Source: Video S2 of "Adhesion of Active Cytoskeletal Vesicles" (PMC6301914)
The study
The authors build cell-free giant lipid vesicles containing an actin cortex and test how the cortex, with or without myosin motors, affects vesicle shape and adhesion to glass. His-tagged Xenopus anillin fragment (1.5 µM) cross-links the actin (10 µM, rabbit muscle) and couples it to Ni-NTA lipids in the inner leaflet. Vesicles with 0.1 µM muscle myosin II are called active; those with cortex but no myosin, passive; those without cortex, cortex-free.

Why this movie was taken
It is part of the basic description of active vesicles, before the adhesion and osmotic deflation experiments. One active vesicle is shown in a single panel. The membrane is labelled with Texas Red (red) and recorded by epifluorescence time-lapse; actin is not shown in this movie. White arrows are the authors' marks beside the vesicle outline. The printed clock runs from 00:00 to 00:20, and the authors state that time is in seconds. The scale bar is probably 5 µm, as in the matching figure panel, but is not stated for the movie itself.

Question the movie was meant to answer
How does the membrane outline of a vesicle with a myosin-containing actin cortex behave over time, including near the arrows?

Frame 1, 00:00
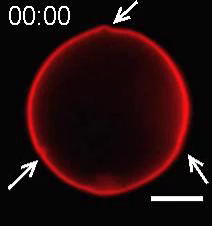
This vesicle is a cell-free model of a cell surface: a fluid lipid bilayer lined by a thin actin shell. The anillin fragment cross-links the filaments and its His-tag holds them to Ni-NTA lipids in the inner leaflet. Muscle myosin II, when fuelled by ATP, slides the filaments past one another, and the cross-links and anchors can pass that contraction on to the membrane as uneven inward pulling. A bare, tense bilayer would settle into a smooth sphere, so lasting or shifting corners imply forces from the cortex. The movie tests whether the outline holds still or is remodelled over seconds.

At the start the vesicle is inflated and nearly round, roughly 15 µm across if the bar is 5 µm, but it is not a relaxed sphere. The Texas Red membrane rises to a small blunt peak near the top arrow, with a flattened, slightly dented stretch beside it. It already bends in at a faint kink near the lower left arrow, and it is still smoothly curved near the lower right one. The outline is unbroken, so the bilayer appears intact. The cortex is probably pulling or stiffening the membrane locally, but actin is unseen and one frame cannot separate active stress from a static, uneven shell. Haze inside the pole opposite the peak may be out-of-focus or folded membrane.

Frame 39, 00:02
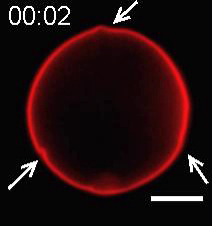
The cortex is probably tugging the membrane inward at one small site: near the arrow on the vesicle's lower left flank, a faint irregularity sharpens into a notch within the first second. The notch varies slightly in depth but stays in place through 00:02. A tense, fluid bilayer would tend to smooth out so sharp a kink quickly, so something is probably holding it, most simply anillin-anchored actin under local myosin tension. A fold or a static defect in the shell drifting into focus could look similar.

The membrane peak near the top arrow persists but wavers, ending a few tenths of a micrometre farther from the arrow if the bar is 5 µm, with the stretch beside it still flattened. The vesicle's overall diameter hardly changes, so this looks like local reshaping, not whole-shell contraction or leakage. Small flickers elsewhere could be thermal, and without a passive vesicle alongside, myosin's share stays unproven.

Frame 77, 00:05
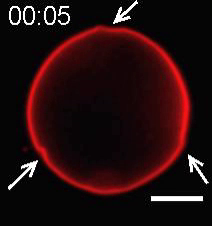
The cortex is now probably loading the membrane unevenly at several separate sites. On the lower right flank, near the third arrow, a smoothly curved stretch straightens from just before 00:04 and by 00:05 meets its neighbour at a distinct blunt corner. The likeliest reading is that anchored actin flattens the stretches on either side, leaving the corner where the inward pull is weaker or the shell yields. Because water crosses the bilayer slowly, enclosed volume should barely change in seconds, so membrane drawn in at one place must bulge slightly elsewhere; the overall diameter indeed stays nearly constant.

The dent beside the top peak persists, if anything a little shallower, while its far shoulder creeps toward the peak. The lower left notch also persists, which favours a cortex-held site over a passing ripple, since micrometre-scale thermal ripples usually relax well within a second. A small labelled particle arrives outside the membrane near this notch only at about 00:05, long after the notch formed, so it cannot be its cause. A corner that sharpens over a second or so suggests changing stress, probably from myosin, though slow rotation of an uneven shell through focus could contribute.

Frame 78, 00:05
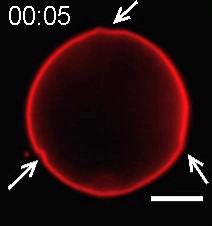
The vesicle holds its deformed shape over this sub-second step while its whole outline jumps by about 0.2 µm, if the bar is 5 µm. The peak and dent at the top, the lower left notch, the lower right corner and the opposite pole all shift together, and the diameter stays the same. Similar jumps have come and gone since the start without adding up to a displacement. A freely diffusing sphere of this size would wander by several tenths of a micrometre in 5 s, so the vesicle is probably held or settled in place and shaken slightly, most simply by vibration of the stage or chamber. The jump is therefore not a contraction, and it says little about forces in the cortex.

The deformations travel with the vesicle, as expected if they belong to its own shell, probably through anillin-anchored actin. Their persistence fits sustained tension, but a static uneven shell would look the same over so short a time. The particle outside the lower left notch moves independently of the vesicle, so it is not membrane being shed from the notch.

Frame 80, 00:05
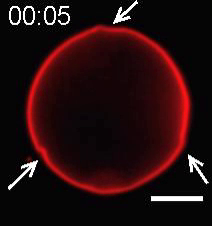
The vesicle does not visibly change shape over this fraction of a second. Its outline jumps back by about 0.2 µm toward the top arrow, if the bar is 5 µm, with the poles, the top peak, the lower left notch and the lower right corner moving together. This reverses the previous jump and again looks like small shaking of a vesicle held in place, not travel or contraction.

The upper right flank looks slightly straighter, but by no more than the outline flickers between any two nearby frames, and the dent beside the peak flickers in the same way. These are differences of a few hundredths of a micrometre, which could be thermal bending or imaging scatter, so they are not evidence that tension is being redistributed. What the step does show is that the notch and corner last unchanged through many such flickers, as sites held by anchored actin, or set in an uneven shell, would.

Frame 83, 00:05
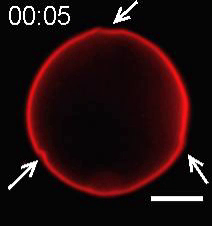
The cortex probably still holds the membrane at its established sites, and the clearest change is at the top, where the dent beside the peak becomes deeper and better defined. It is now about 0.1 µm deep, if the bar is 5 µm, and its far shoulder sits slightly closer to the peak. The flank below that shoulder looks a little straighter, but this is close to the outline's ordinary frame-to-frame flicker. Dent depth flickers too, so its deepening is only modestly above that background. A plausible cause is anchored actin pulling inward there under varying myosin tension, but thermal undulation or a small focus change could do the same.

The poles, top peak and lower left notch all jump together by about 0.2 µm away from the top arrow, undoing the previous shift. The vesicle is being shaken about a fixed position. The persistent notch and near-constant diameter again argue for local deformation without whole-shell contraction.

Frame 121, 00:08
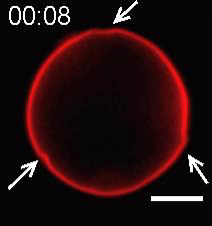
The vesicle appears to rotate slightly, carrying most of its deformations along, while its cortex keeps reshaping the membrane near the lower right corner. The top dent with its two shoulders slides away from its arrow and the lower right corner climbs the flank, both by about 4°, while the lower left notch slips toward the bottom pole by about 2°, or 0.3-0.5 µm overall if the bar is 5 µm. Brownian rotation could turn a freely suspended vesicle this size nearly that far in 3 s. The shared sense of motion suggests that a connected anillin-actin shell carries them. The gentle bend on the upper right flank hardly moves, however, so the shell is not turning as a perfectly rigid body.

Rotation does not explain the change in shape. From about 00:06 the corner sharpens and the stretch above it flattens to slightly concave by 00:07, while the top peak blunts and its far shoulder becomes crisper. Myosin is probably redistributing tension within the shell, although tilting through focus could mimic some of this. The outside particle slides past the lower left notch and disappears at about 00:06, and the notch remains as before, so the encounter had no lasting effect on it. The steady diameter still argues for local deformation rather than overall contraction.

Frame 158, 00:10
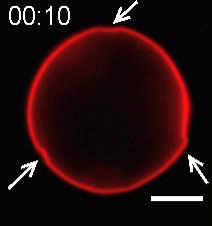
The cortex is probably drawing the membrane in more sharply just above the lower right corner, where the flattened stretch seen at 00:08 deepens into a small notch by 00:10, leaving the corner as a protruding lip. A sharp kink that persists and deepens over about two seconds is hard to attribute to a freely rippling bilayer. It fits anchored actin under growing local tension, with the lip marking either weaker coupling or a stiff edge of the shell.

The vesicle also turns back by roughly 3°, undoing most of its previous rotation, without any lasting change of position. The top dent, lower left notch and lower right corner keep roughly their spacing, so a connected shell is rocking in place, by rotational Brownian motion or slight flow.

The top dent becomes shallower and the upper right flank wavers without a clear trend. Stronger haze inside the upper left wall suggests tilt or out-of-plane membrane, which could contribute to these changes. The steady diameter still indicates local reshaping.

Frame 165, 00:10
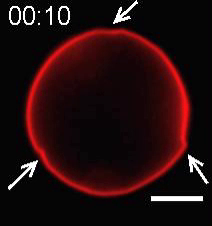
The vesicle shows no clear change of shape over this half second, apart from a turn of less than about 1° that continues the return rotation. The notch above the lower right corner keeps its sharp lip, so the shell probably holds the membrane firmly there, and the lower left notch persists at nearly the same depth.

Both poles jump about 0.2 µm away from the top arrow, if the bar is 5 µm. This is the same to-and-fro shaking seen earlier, which does not add up to travel. The membrane between the top shoulder and the right side flickers straighter and rounder from frame to frame, but no more than stretches of the outline that carry no deformation. That flicker is a few hundredths of a micrometre and could be thermal or imaging scatter, so it gives no evidence of fluctuating motor stress. Against it, notch and lip stand out as structures that outlast many flickers.

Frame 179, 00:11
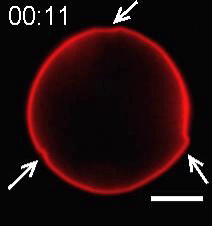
The cortex appears to tighten its grip at one site: within about a second the notch above the lower right lip roughly doubles in depth, to about 0.16 µm if the bar is 5 µm, and the lip becomes much more pinched. The lip also moves 2-3° up the flank, away from the bottom pole. The lower left notch, the upper right flank and the rest of the wall hardly turn, and the top dent slides by only about 1.5°. The lip's movement is therefore mostly local remodelling, not rocking of the whole vesicle.

A kink that deepens steadily for a second while its surroundings stay put is the best evidence so far for a locally changing pull. Anchored actin shortening under myosin tension just above the lip would draw the membrane in and gather the lip outward. A shell edge buckling under stress stored elsewhere, or a tilt that brings a deeper part of the fold into focus, could look alike.

The far shoulder of the top dent is slightly crisper, and the lower left notch is only a little shallower. Overall size is steady.

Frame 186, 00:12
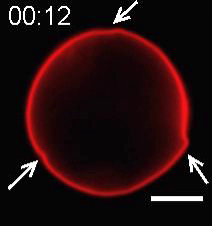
The cortex holds its pattern of deformations over this half second, with no measurable turn of the shell. The whole outline jumps by about 0.2 µm away from the top arrow (if the bar is 5 µm), again as part of the to-and-fro shaking.

The two notches do not behave alike. The one above the lower right lip stays as deep as before, perhaps slightly deeper, so the anillin-actin shell probably still grips the membrane firmly there. The lower left notch looks softer, part of a slow loss of depth of roughly a quarter since 00:10. That suggests its local tension is easing, perhaps as cross-links slip or myosin lets go, though slight tilt or defocus could also soften it. The dent beside the top peak and the upper right flank show nothing beyond their usual flicker. The steady diameter again gives no sign of whole-shell contraction.

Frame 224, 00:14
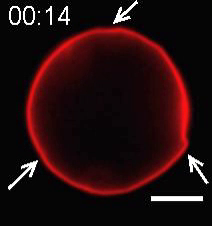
The cortex is probably shifting its load between sites: the lower left notch lets go just as a corner on the upper right flank sharpens. The notch, fading slowly until then, flattens within about half a second between late 00:13 and 00:14 and leaves an almost smooth stretch. A site that lasted more than 13 s and then vanished so fast suggests a hold giving way, such as anillin cross-links slipping or an anchored patch detaching, though tilt could carry it out of focus.

The upper right flank has carried a gentle bend at the same place since the start. From about 00:13 the membrane between the top shoulder and this bend flattens until it is barely concave, and by 00:14 the bend is a distinct blunt corner. Its build-up over about a second fits anchored actin drawing that stretch inward, probably under myosin tension, better than a quick thermal ripple.

The top dent fades and its far shoulder blunts. The notch above the lower right lip reaches its greatest depth, about 0.2 µm if the bar is 5 µm, near 00:13 and then eases slightly while the lip stays sharp. The shell turns by only about 1-2° and overall size is steady, so rigid motion in the focal plane cannot explain this, but myosin's role remains inferred.

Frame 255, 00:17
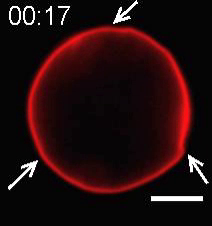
The vesicle now makes its largest turn so far, and the cortical deformations travel with it. The top shoulder, the upper right corner and the plain stretches of wall all shift in the same sense by about 7°, close to 1 µm if the bar is 5 µm, most of it in the last second. The lower right lip goes further, about 10°, and comes down past its arrow. Such coherence supports one connected anillin-actin shell. In water, Brownian rotation of a vesicle this size should typically give only 2-3° in this time, and the vesicle barely changes position, so a weak flow, a tilt or a slide of the shell probably contributes.

The shell also changes shape as it turns. The stretch between top shoulder and upper right corner stays nearly flat to slightly concave while the corner, sharpest at about 00:16, rounds, and the top shoulder sharpens. The notch above the lip loses about half its depth, so even this firm site partly relaxes, and the lip's extra movement probably reflects that. Cross-link slippage or shifting myosin tension could explain this; tilt could mimic it. The lower left flank ends smooth, with no recovery of its notch. Overall size holds steady.

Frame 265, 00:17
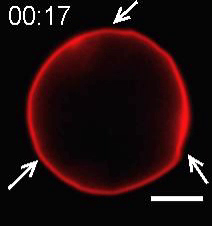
The shell is probably letting go of its most tightly held fold. Just after the start of this half second, the notch above the lower right lip opens to an almost straight stretch within about 0.2 s, leaving the former lip as a blunt, wide-angled corner. So quick an opening, after several seconds of firm hold, fits cross-links or membrane anchors giving way, with the tense bilayer then smoothing itself.

The end of the large turn runs through the same moment. The upper wall, the upper right flank and the bottom shift by a further 1-2° in the same sense, and the corner itself by 2-3°, about 0.3-0.4 µm if the bar is 5 µm. Most of the corner's movement is therefore shared rotation, with a small remainder from its own reshaping.

The upper right corner stays blunt, with no clear re-sharpening yet, so nothing shows that the released tension has been taken up there. The internal haze fades further at the bottom pole and along the right side but hardly changes inside the upper left wall; a continuing tilt could explain this and could have helped carry the fold out of view. The lower left notch stays absent and the diameter is unchanged, giving no evidence of global contraction.

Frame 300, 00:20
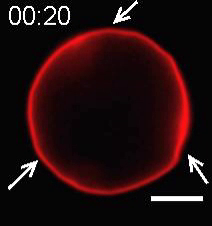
The cortex probably reloads two sites after the release. The stretch above the lower right corner stays almost straight until about 00:18, then a shallow hollow, about 0.1 µm deep if the bar is 5 µm, reappears beside the corner and lasts to the end. The pinched lip does not return. A partial recovery within a second and a half suggests that actin there regains some hold, perhaps as cross-links rebind or myosin takes up slack, although tilt could bring a neighbouring part of the fold into view.

The upper right corner persists for the whole 3 s and becomes somewhat sharper again, while the membrane above it flattens. That is too long for a free thermal ripple and fits a site held by anchored actin. The shell turns by only another 1-2°, until about 00:18, and then stays put, so the large turn has ended. Faint kinks near the lower left flank come and go, without recovery of the old notch.

Over 20 s, this active vesicle kept its overall size while its corners formed, moved and softened. That fits a contractile shell that remodels, but without visible actin or a passive control, myosin's share remains inferred.

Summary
The vesicle models a cell surface. Its fluid bilayer is lined by actin that anillin fragments cross-link and anchor to Ni-NTA lipids. Myosin II, if fuelled, can pull unevenly on this shell and so on the membrane. Over 20 s the membrane is reshaped locally while the vesicle stays intact and its diameter varies by only about half a percent. At 00:00 it is nearly round, with a small top peak beside a dent and a faint kink on the lower left flank. The kink sharpens into a notch within about a second, and by 00:05 a corner forms on the lower right flank. That corner becomes a lip with a notch above it by 00:10, which deepens markedly until about 00:13. The lower left notch collapses within about half a second just before 00:14, as a gentle bend on the upper right flank sharpens into a corner. At 00:17 the notch above the lip opens within about 0.2 s; a shallow hollow returns there by 00:19, and the upper right corner persists. The outline is shaken by up to about 0.2 µm from frame to frame without travelling, and slower turns carry several deformations together, as a connected shell would. Shifting cortical tension is the likely cause of the reshaping, though actin was not imaged. In other actomyosin liposomes, more of a membrane-anchoring cross-linker makes deformation by myosin more frequent [PMC12139798].

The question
The outline changes continually but locally: notches, corners and flattened stretches form, last for seconds, move and relax, without whole-vesicle shrinkage. Near the top arrow, the peak and dent of 00:00 become a dent between two similar shoulders by about 00:08, and the region is smoother by 00:20. Near the lower left arrow, the notch is clear at 00:05 and 00:10 and gone by 00:14. Near the lower right arrow, a corner at 00:05 becomes a pinched lip between 00:10 and 00:14, then a blunter corner with a shallow hollow above it at 00:20. The movie answers clearly how this vesicle's outline behaves, but only partly why. Rotation or tilt explains some of the movement, and a single vesicle without a passive control cannot show that myosin drives it.

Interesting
1. The membrane forms straight or slightly concave facets meeting at corners, especially at 00:14 and 00:20. This could mean that a thin elastic shell is buckling, with or without motors pulling. Confidence in the shape is high, in the cause low. Imaging actin and membrane in 3D, in active, passive and cortex-free vesicles, would test it.

2. Deformations form over about a second or more, last long, and can let go fast. The lower left notch lasted more than 13 s and vanished in about half a second; the notch above the lip held for several seconds and opened in about 0.2 s. One site sharpened as another collapsed (00:13–00:14). Cross-links slipping or anchors detaching could pass tension between patches. Confidence is high for the timing, low for a causal link. Correlating curvature between sites, while varying anillin or inhibiting myosin, would test it.

3. The vesicle turns back and forth by 3-4° early on, then by about 7° around 00:14–00:17, although its centre hardly moves. Internal haze weakens at the bottom pole and right side while strengthening at the upper left. Flow, tilt or cortical rearrangement could contribute. Confidence in the turn is moderate, in its cause low. Tracking membrane-bound beads in 3D alongside free tracer beads would separate these.

